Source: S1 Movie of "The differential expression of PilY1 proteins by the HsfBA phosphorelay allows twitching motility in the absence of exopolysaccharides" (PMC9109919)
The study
M. xanthus moves on surfaces in two ways, by gliding and by twitching, in which polar type IV pili extend, bind exopolysaccharides (EPS) and retract. The authors use a genetic screen, motility assays and microscopy to ask which factors affect pilus-driven movement and its dependence on EPS.

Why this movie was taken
It shows the starting strain of the screen, ΔepsW ΩcglB, as a reference for movies of other strains. It lacks EpsW, a response regulator that promotes EPS production, and CglB, a gliding motility protein; the pilus genes are intact. A mini colony is filmed on a 1% CYE agarose pad at room temperature with a ×40 objective. Single grey panel with no fluorescent marker described; it looks like transmitted light, but the contrast method is not stated. One frame every 30 s, 63 frames; the printed clock runs from 00:00 to 31:00, read as min:s. Scale bar 5 µm.

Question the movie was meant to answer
Do cells in a group of this strain move, in what way, and does the colony edge change position over time?

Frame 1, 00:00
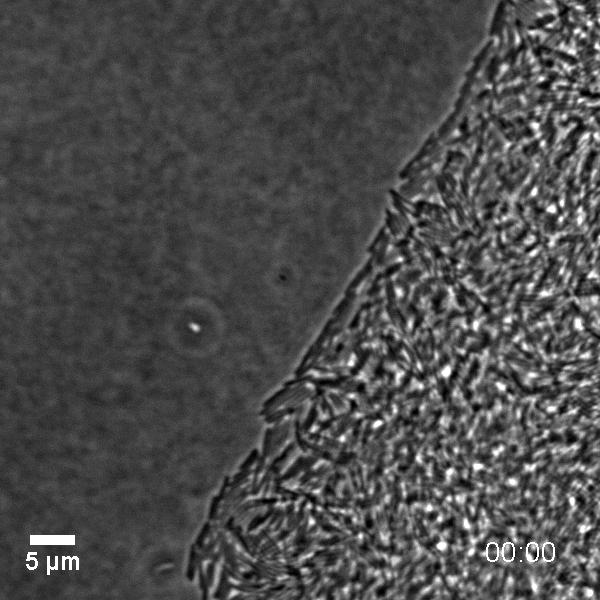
This mini colony of *Myxococcus xanthus* rods has only one of its two motility engines intact. Without CglB, known from other work as an outer-membrane adhesin that anchors the gliding machinery to the surface, cells should not glide, so sustained active travel should depend on type IV pili. Pili normally extend from the leading pole, stick to EPS on neighbours or the surface, and are retracted by the PilT motor, pulling the cell forward; pole switching reverses it. Losing EpsW should lower EPS, leaving the pili with less to grip. The movie therefore asks whether intact pili still move cells within a group, and whether any movement carries the edge outward.

At the start, the colony is densely packed and compact. Many outermost rods lie lengthwise along the boundary, with a few small side-by-side bundles pointing obliquely outward, and no rafts or clearly recognisable single cells have spread onto the agar beyond. The interior is a crowded mesh of differently oriented, probably overlapping cells. This edge would fit cells held together with little outward twitching, but crowding, growth or the liquid film at the margin could also align them. One frame cannot tell whether these cells are stationary or moving in place.

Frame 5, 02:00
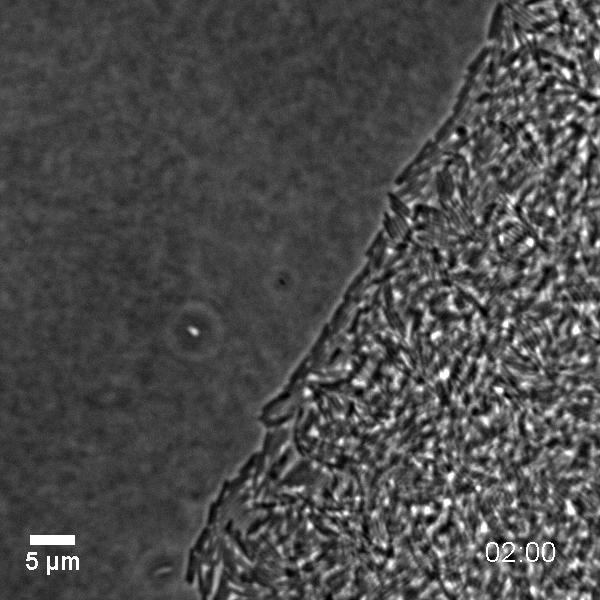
A row of cells on the boundary is already sliding while the colony as a whole holds its edge. Above the upper notch, the rods lying end to end along the margin shift lengthwise by about 0.5 µm, and the gap between the row's tip and the next cell narrows. Pilus retraction against neighbours is a likely driver, since pili are intact and gliding should be disabled, although a push from cells farther back would move the row the same way.

In the crowded interior, rods seem to take a new angle at 01:30 and return by 02:00. Widely separated parts of the colony change together, so this is mostly focus rather than cells turning in concert. Not all of the fine pattern comes back, so some inner cells probably do shift, but I cannot follow one rod well enough to give its speed.

In the lower oblique bundle, the side-by-side inner rods become indistinct, leaving a pale area outlined by cells that may have slipped inward or changed height. No cell or raft moves onto the agar; the small common shift of colony and surface specks is stage drift.

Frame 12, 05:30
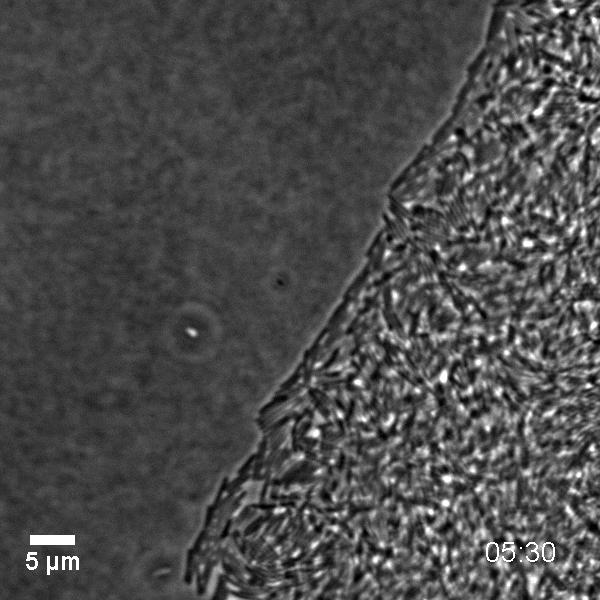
The boundary row above the upper notch keeps sliding, advancing about another 1 µm lengthwise and nearly closing the gap in front of it by 05:30. A steady creep of about 0.3 µm per minute by a whole row could come from several cells pulling on the one ahead, or from pressure behind them; no pili are visible to decide.

Deeper in, rods look aligned into streaming patches at 04:30 and much less so at 05:30. The same change of apparent angle runs through all parts of the colony at once, so focus explains most of it and it is poor evidence for streams of cells. Some rods and bright spots keep their places throughout.

At the lower oblique bundle, side-by-side rods reappear in the pale pocket by 05:30, together with that focus change, so they had probably stayed there. Near the lowest part of the margin a gap opens behind the outermost cells from about 03:30 and persists, which does show neighbouring cells parting. No raft or cell leaves, so these movements have produced no clear outward spread.

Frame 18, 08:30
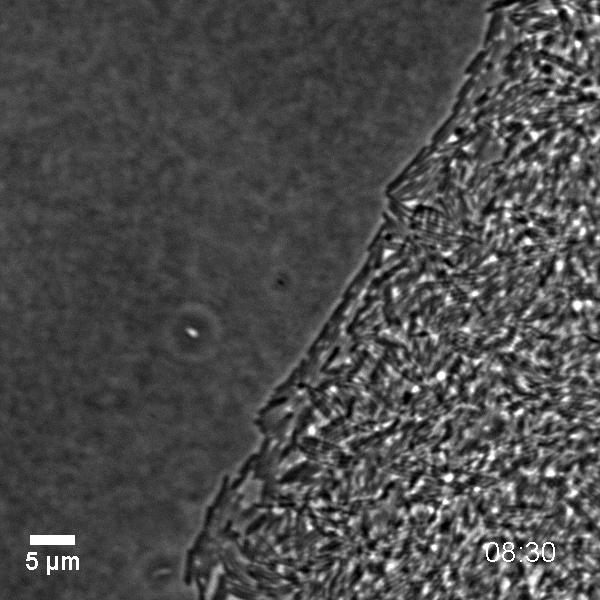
The sliding boundary row meets the cells across the upper notch and begins to push past them, advancing another 0.5 µm or so more slowly than before. The slowing fits cells that now have neighbours in their way, or pili with less to grip. Just behind the notch, one set of parallel rods lies across another by 08:00–08:30, making a crosshatch best explained by two overlapping sheets of cells.

At the uppermost margin, one rod that had lain flush with the edge slides or turns so that its tip projects by just under 1 µm, more than a cell width. This is a real if small outward move, and the cell stays attached to the colony.

Deeper in, oblique streaks sharpen and fade, but rods change their apparent angle over the whole colony together, so focus is the main cause and pilus pulls need not be invoked. At the lower oblique bundle the inner rods fade again within their outline. No raft crosses onto the agar, and most boundary rods hold their line.

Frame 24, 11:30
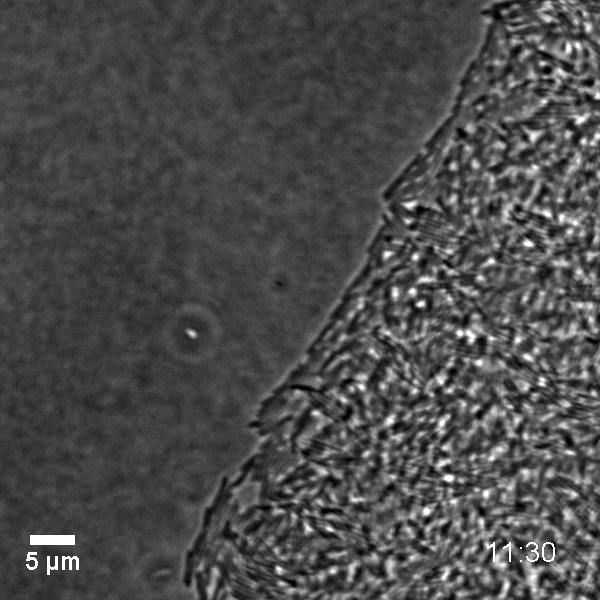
The lower oblique bundle moves outward as a unit: its outer end advances about half a micrometre during this interval, and about 1 µm since the start. Side-by-side rods that keep their order while shifting together could be pulled along by cells at the tip, or pushed by crowded cells behind. A curved rod now arches along the bundle's inner side, suggesting a cell bending as it is forced past its neighbours. Meanwhile the boundary row slides another 0.5 µm and its tip starts to overhang the upper notch.

Behind that notch, the crosshatch gives way to a single set of parallel rods by 11:30, so one of the overlapping sheets has moved away or left focus. Deeper in, an oblique patch stands out at 10:30 and other groups at 11:30, but the angle changes everywhere in the colony at once, which points to focus. One bright spot holds its place throughout, so the interior is not flowing as a block.

The margin therefore reshapes locally by about 1 µm in several places without any raft or cell leaving it.

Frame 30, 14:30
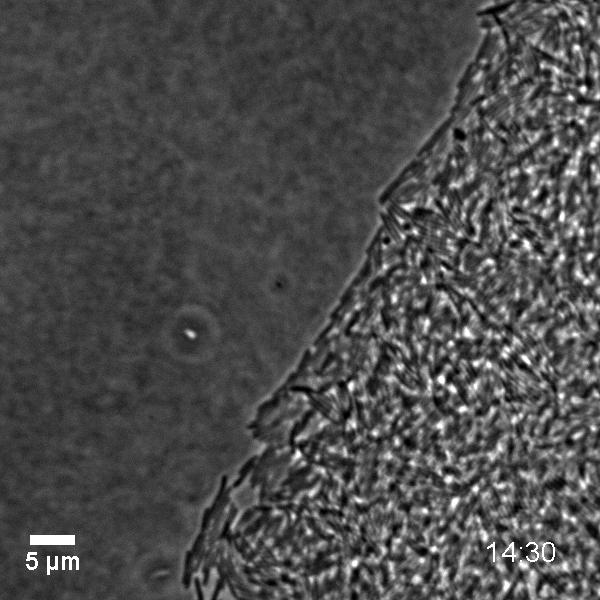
The boundary row reaches farther over the upper notch, sliding about 0.6 µm more, so this one group has now travelled close to 3 µm in the same direction. Such persistence fits cells that keep pulling or being pushed along the edge rather than random jostling.

Behind the notch, the crosshatch returns at 13:00 in the place where one set of rods had been seen alone. The second sheet was therefore probably still there and out of focus, which supports two layers of cells here. The bundle then loosens into a fan, and a compact dark body behind the edge becomes conspicuous from about 13:30, possibly a cell tilted end-on.

Deep in the colony, parallel groups recognisable at 13:00–14:00 seem to disperse at 14:30. Rods in every part of the colony change apparent angle in that frame, so this is mainly focus. In the lower oblique bundle the curved rod stays. Just above it, a small step opens in the boundary from about 13:30 as neighbouring edge rods part. No raft leaves.

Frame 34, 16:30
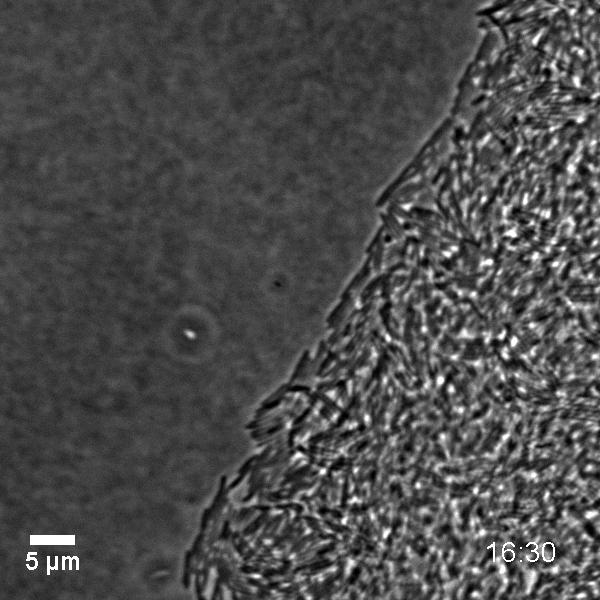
The boundary opens just above the lower oblique bundle. Rods that had lain end to end separate, and a pale step forms between the boundary row above and the rod ahead of it; the edge retreats there by roughly 1 µm. A cell has probably slipped inward or beneath its neighbours, since none is seen on the agar. Pili pulling cells toward the colony would do this, as would neighbours sliding apart along the edge.

The boundary row at the upper notch slows, advancing only about 0.3 µm.

Inside, a small block of parallel rods deep in the colony is crisp at 15:00, missing at 15:30, back at 16:00 and faint at 16:30, always in the same place. Rows elsewhere alternate in step with it, and so do the rods filling the pale pocket of the lower bundle. A single shared cause, focus, explains all three, so these cells most likely stayed where they were. The movement that can be trusted in this interval is at the edge, which reorganises without sending out a raft.

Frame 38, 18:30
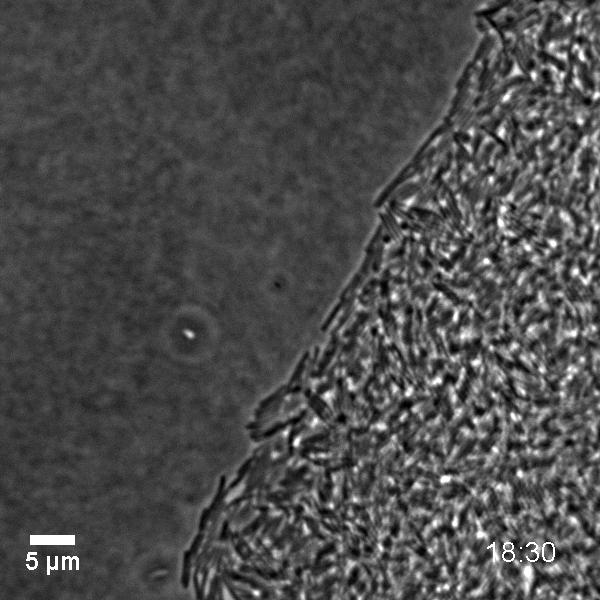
The cell at the end of the boundary row begins to move into the step above the lower oblique bundle. The row's leading end advances lengthwise by about 0.7 µm, roughly a cell width but all in one direction, and a thin end rod stands out by 18:30. The open space ahead may let it move, while pili gripping the cells beyond, or a push from the row behind, could drive it. At the upper notch, by contrast, the row that had been creeping comes to rest by about 17:30, so cells along one edge differ in when they move.

Deep inside, the small parallel block is crisp at 17:30 and gone at 18:30, and the curved sheet behind the top of the margin is mostly gone by 18:00. Apparent rod angle changes throughout the colony at 18:30, so these losses are probably focus and do not show cells remixing.

In the lower oblique bundle, the curved rod is hard to make out by 18:30 and a short, tight group of oblique rods lies just behind it. The bundle's outer outline holds, and no raft leaves.

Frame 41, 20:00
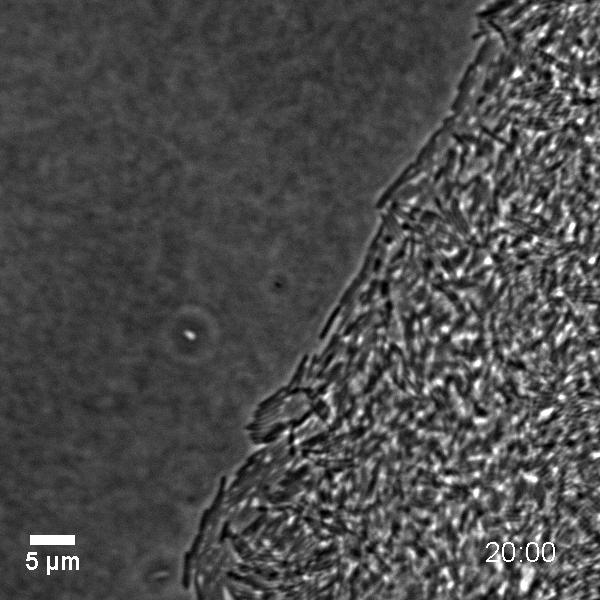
The boundary cell above the lower oblique bundle keeps creeping. Its leading end advances another 0.7 µm or so toward the bundle, and it now shows as a distinct thin rod at the end of the boundary row. The rod ahead, which borders the far side of the step, also shifts the same way, by a few tenths of a micrometre, so the step travels along the edge. Several edge cells moving in one direction would fit cells pulling on those in front, or being pushed along together.

Deep in the colony, the parallel block lost at 18:30 is visible again at 19:00 in its old position, and a distinct oblique rod nearer the edge is obscured at 19:00, then reappears in nearly the same place and orientation at 19:30 and 20:00. These cells evidently stayed put while the focus shifted or others passed over them, so a vanished rod need not have moved.

In the lower oblique bundle, parallel rods become distinct again across the outer part of the pale pocket. No cell spreads onto the agar.

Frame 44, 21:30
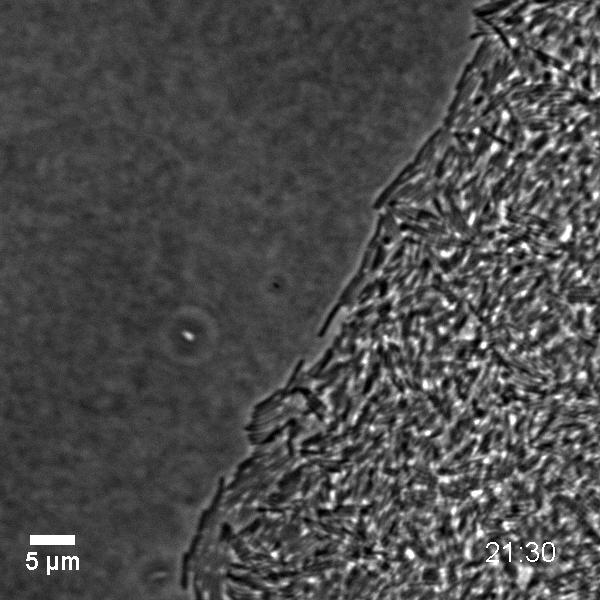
The boundary cell above the lower oblique bundle pauses. Its leading end, which had been creeping toward the bundle, stays within about 0.2 µm of the same place relative to the agar. A stop without any obvious obstacle in the step ahead suggests that its drive is intermittent, as expected if pili only sometimes find a grip, though its hold on the cells behind could also restrain it.

Deep in the interior, a patch of oblique rods is clear at 20:30 and gone by 21:00, and differently angled rows take over before loosening at 21:30. Rods change apparent angle over much of the colony at the same times, so focus accounts for most of this. One compact dark body stays in place throughout, so the cells are not flowing together as a block. Slower exchange between neighbours remains possible but cannot be followed rod by rod.

A curved sheet of aligned rods is again visible behind the top of the margin, as at 16:30, and has probably just returned to focus. At the uppermost margin the rod tips continue to edge outward slightly. No cell or raft leaves.

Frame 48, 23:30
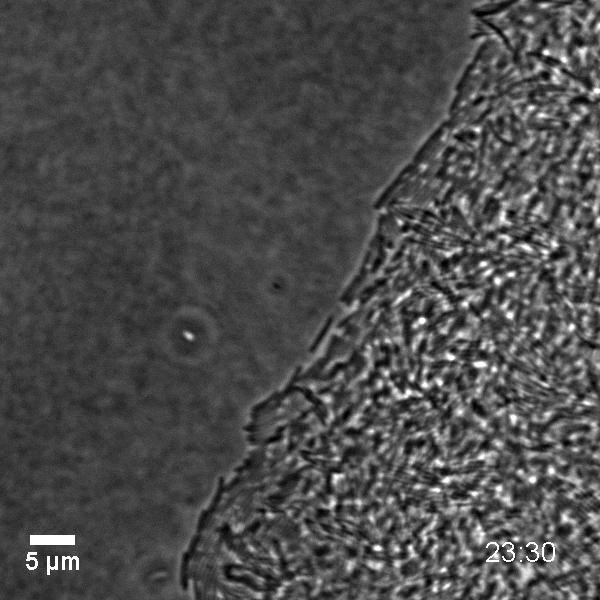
One cell now gives the clearest evidence of active movement. A rod on the boundary between the upper notch and the lower oblique bundle separates from the rod above it by 22:00, then slides lengthwise along the edge toward the bundle. It advances roughly 2 µm, mostly between 22:00 and 23:00, opening a gap while its upper neighbour largely stays put. Growth would be much slower than this, and drift or focus would not move one cell alone. Pilus retraction against neighbouring cells or residual EPS is the likely drive, though a push from cells behind it remains possible. Its path is telling: it follows the boundary rather than crossing it, perhaps because grip, or the liquid film, is better there than on bare agar.

Behind the upper notch, the fan tightens into a more parallel inward-pointing bundle by 23:30. Deeper patches keep changing, while rods within the lower bundle fade, possibly through focus. The colony edge still does not advance.

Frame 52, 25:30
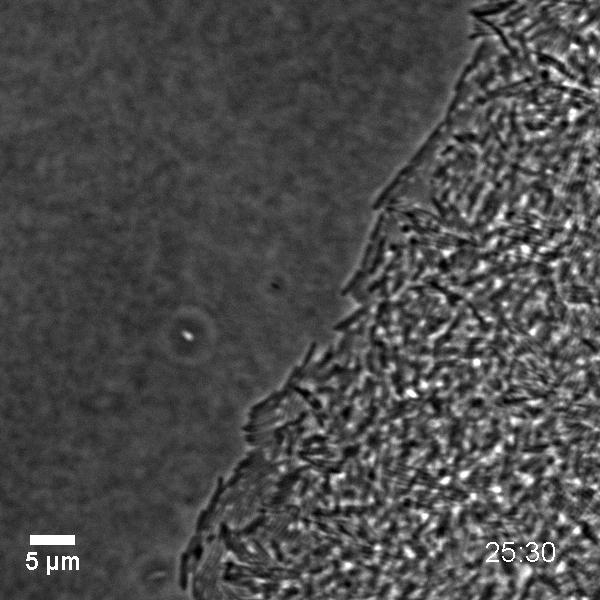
The boundary cell that began sliding during the last interval keeps going and speeds up, so its movement looks like sustained travel rather than a brief nudge. It covers about 0.3 µm in the first 30 s, 0.8 µm in the next, and then 1.1 µm in each of the last two, roughly 3 µm in all by 25:30, in the same direction as before. Its leading end reaches the rear of the rod ahead and starts to slip along that rod's inner side. Repeated pilus retraction against cells ahead or residual EPS is the likely engine. A push from behind seems less likely because a gap stays open at its trailing end, although inner cells could still drag it sideways.

Behind it, an obliquely oriented cell becomes distinct by 25:00 and occupies part of the vacated margin. Its tip stays near the old boundary, so cells exchange places at the edge without advancing it.

Deeper in, the rows change angle at 25:00 across the whole colony together, which reflects focus, while a cluster of bright spots stays put. No raft leaves the colony.

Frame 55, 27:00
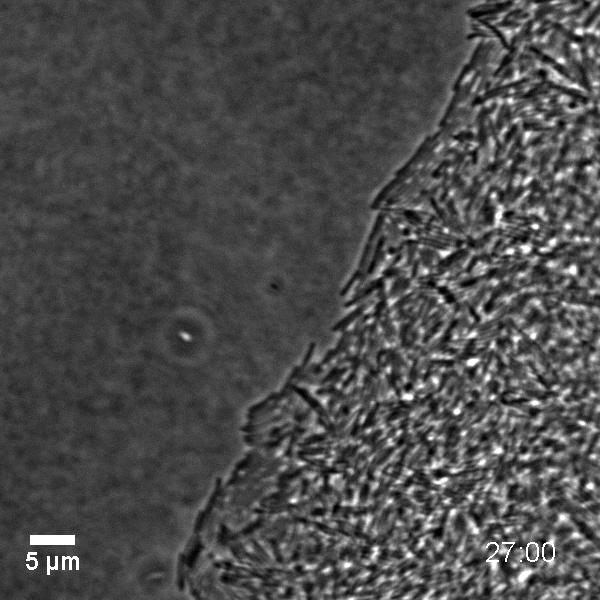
The boundary cell stops and then slips back. It advances another 0.5 µm to about 26:00, holds until 26:30, and by 27:00 its visible end has backed up by roughly 0.5 µm while the oblique rod behind it and the agar specks keep their places. The cell may have recoiled when pili lost their hold, or tilted; the step is too small to call a true reversal of direction. Its leading end lies against the rod ahead, so it may also have been blocked. The gap at its trailing end remains. Behind it, a second oblique rod is distinct by 27:00 beside the one that had occupied the margin, partly filling the small recess without extending the edge.

Deeper in, rods appear to switch between steep and low angles at 26:30 and 27:00, yet a short hooked rod and a dark segmented body hold position. The switch is common to the whole colony and so is mostly focus. Rods in the lower bundle and behind the lowest margin sharpen and fade for the same reason. No raft leaves the colony.

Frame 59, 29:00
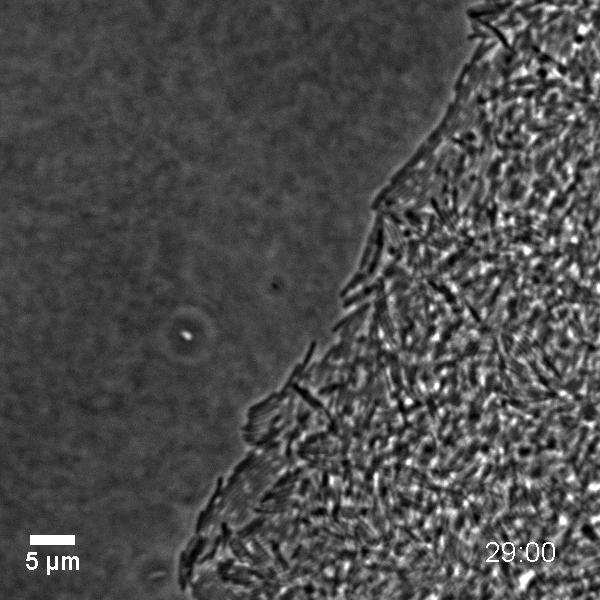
The boundary cell stays parked: its end moves by no more than about 0.3 µm in two minutes, with no sustained advance or reversal. The gap behind it remains, and the oblique rods in the recess largely hold position. Its pili may lack purchase, or the cells ahead, which its leading end already overlaps, may block it.

Deep inside, the low-angle rows seen at 27:00 give way to steeper rods at 27:30, return at 28:30 in nearly the same place, then yield again at 29:00 to the pattern of 27:30. Cells would not turn together and turn back so exactly, and distant parts of the colony alternate in step, so this is the focus changing over a largely unchanged arrangement. It gives no sign of pulling by pili, nor is it good evidence for separate sheets. The segmented dark body stays put. The hooked rod near it is overlain by a longer, straighter rod at 28:00 and is no longer clear by 29:00, so some local movement or overlap is still possible. No raft leaves, and the edge does not advance.

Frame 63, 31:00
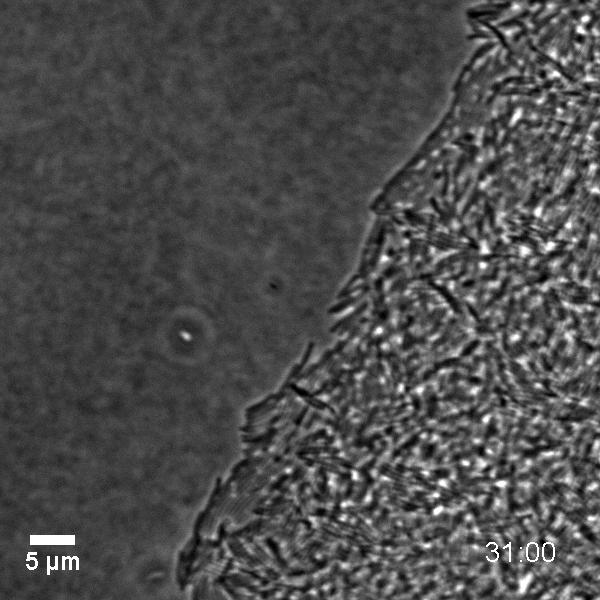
Another edge cell now moves individually, while the earlier boundary cell stays paused. In the recess behind that paused cell, the middle of the oblique rods slides lengthwise outward by about 1.7 µm in the single minute from 29:00 to 30:00, then holds; its neighbours shift much less. That selectivity argues against drift. A pilus pulling on residual EPS could drive it, but a push from inner cells is equally possible. The cell stops with its tip beside its neighbours', refilling the recess rather than leading a raft outward.

Deeper in, a dark oblique row faintly present at 29:30 is lost at 30:00 and returns by 30:30 in the same place, beside the fixed segmented body, so it went out of focus and did not move.

Over 31 minutes, at least some cells in this strain move in short, intermittent slides. The edge reshapes locally, with a few tips and the lower bundle about 1–2 µm farther out and the recess about 2 µm farther in, but most of the edge moves by only about 0.2 µm. That fits working pili with limited EPS grip, although this movie alone cannot establish the cause.

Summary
*M. xanthus* cells twitch by extending polar pili, binding EPS on neighbours or the surface, and retracting. Here the pilus genes are intact, gliding should be blocked without CglB, and EPS should be scarce because EpsW is needed to make it [PMC4671073]. The cells formed a compact mass with outer rods mostly lying along the boundary. Inside, aligned patches seemed to come and go every 30 s, but rods in all parts of the colony changed apparent angle together and then changed back, so this is mainly focus. Beneath it the interior pattern altered gradually over minutes.

Movement was clearest at the boundary. A row of rods crept about 3.3 µm lengthwise past the upper notch between 00:00 and 17:30, then stopped. One rod crept about 1.4 µm along the edge (17:00–20:00), paused, slid about 2 µm (21:30–23:30) and 3 µm more (23:30–25:30, up to about 2 µm per minute), then slipped back about 0.5 µm and parked. Another slid about 1.7 µm outward at 29:00–30:00. No cell or raft left. Pilus retraction is a plausible cause that the movie does not test.

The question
The movie answers partly. At least some cells move, in short, intermittent lengthwise slides. How many interior cells move remains unclear because cells overlap and focus varies. In the study's companion movie of a colony without PilA or CglB, the cell pattern stays nearly unchanged for 5 min, whereas here it changes substantially even between frames in similar focus. That suggests pili contribute, though the two were not imaged alike.

After correcting for drift, the edge shows no coherent advance: its median shift over 31 min is about 0.2 µm. It changes locally. The uppermost rod tips and the lower oblique bundle end about 2 µm farther out, the upper notch about 1.3 µm, and a recess near the parked cell about 2 µm farther in. In the companion movie of the same background carrying an hsfB mutation, the edge travels tens of micrometres in the same time, so this method can show spreading when it occurs. One half-hour view cannot exclude slower spreading or establish that pili drive the slides.

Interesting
1. Cells may travel more readily along the boundary than across it: the creeping row and the tracked rod both followed the edge. Neighbour-bound EPS or the liquid film could guide them. Confidence: moderate for movement, low for cause. Test: track sparse fluorescent cells with and without PilA or PilT, and vary pad wetness.

2. The tracked boundary cell accelerates, stops, slips back slightly and stays parked for at least four minutes. It may lose grip, be blocked by the rod it came to overlap, or have inactive pili. Other work shows that pili can move cells without EPS in a viscous medium on plastic [PMC3016331], so poor grip on agar is a reasonable guess. Confidence: high for the pause, moderate for the slip, low for cause. Test: image labelled pili and EPS together, and add purified EPS.

3. Cells overlap near the upper notch, where crossed sets of rods appear, vanish and return in place. Whether layers differ in mobility is open, because focus changes mimic regrouping. Confidence: moderate for layering, low for differing mobility. Test: confocal time-lapse of mixed fluorescent cells, comparing speeds by height.

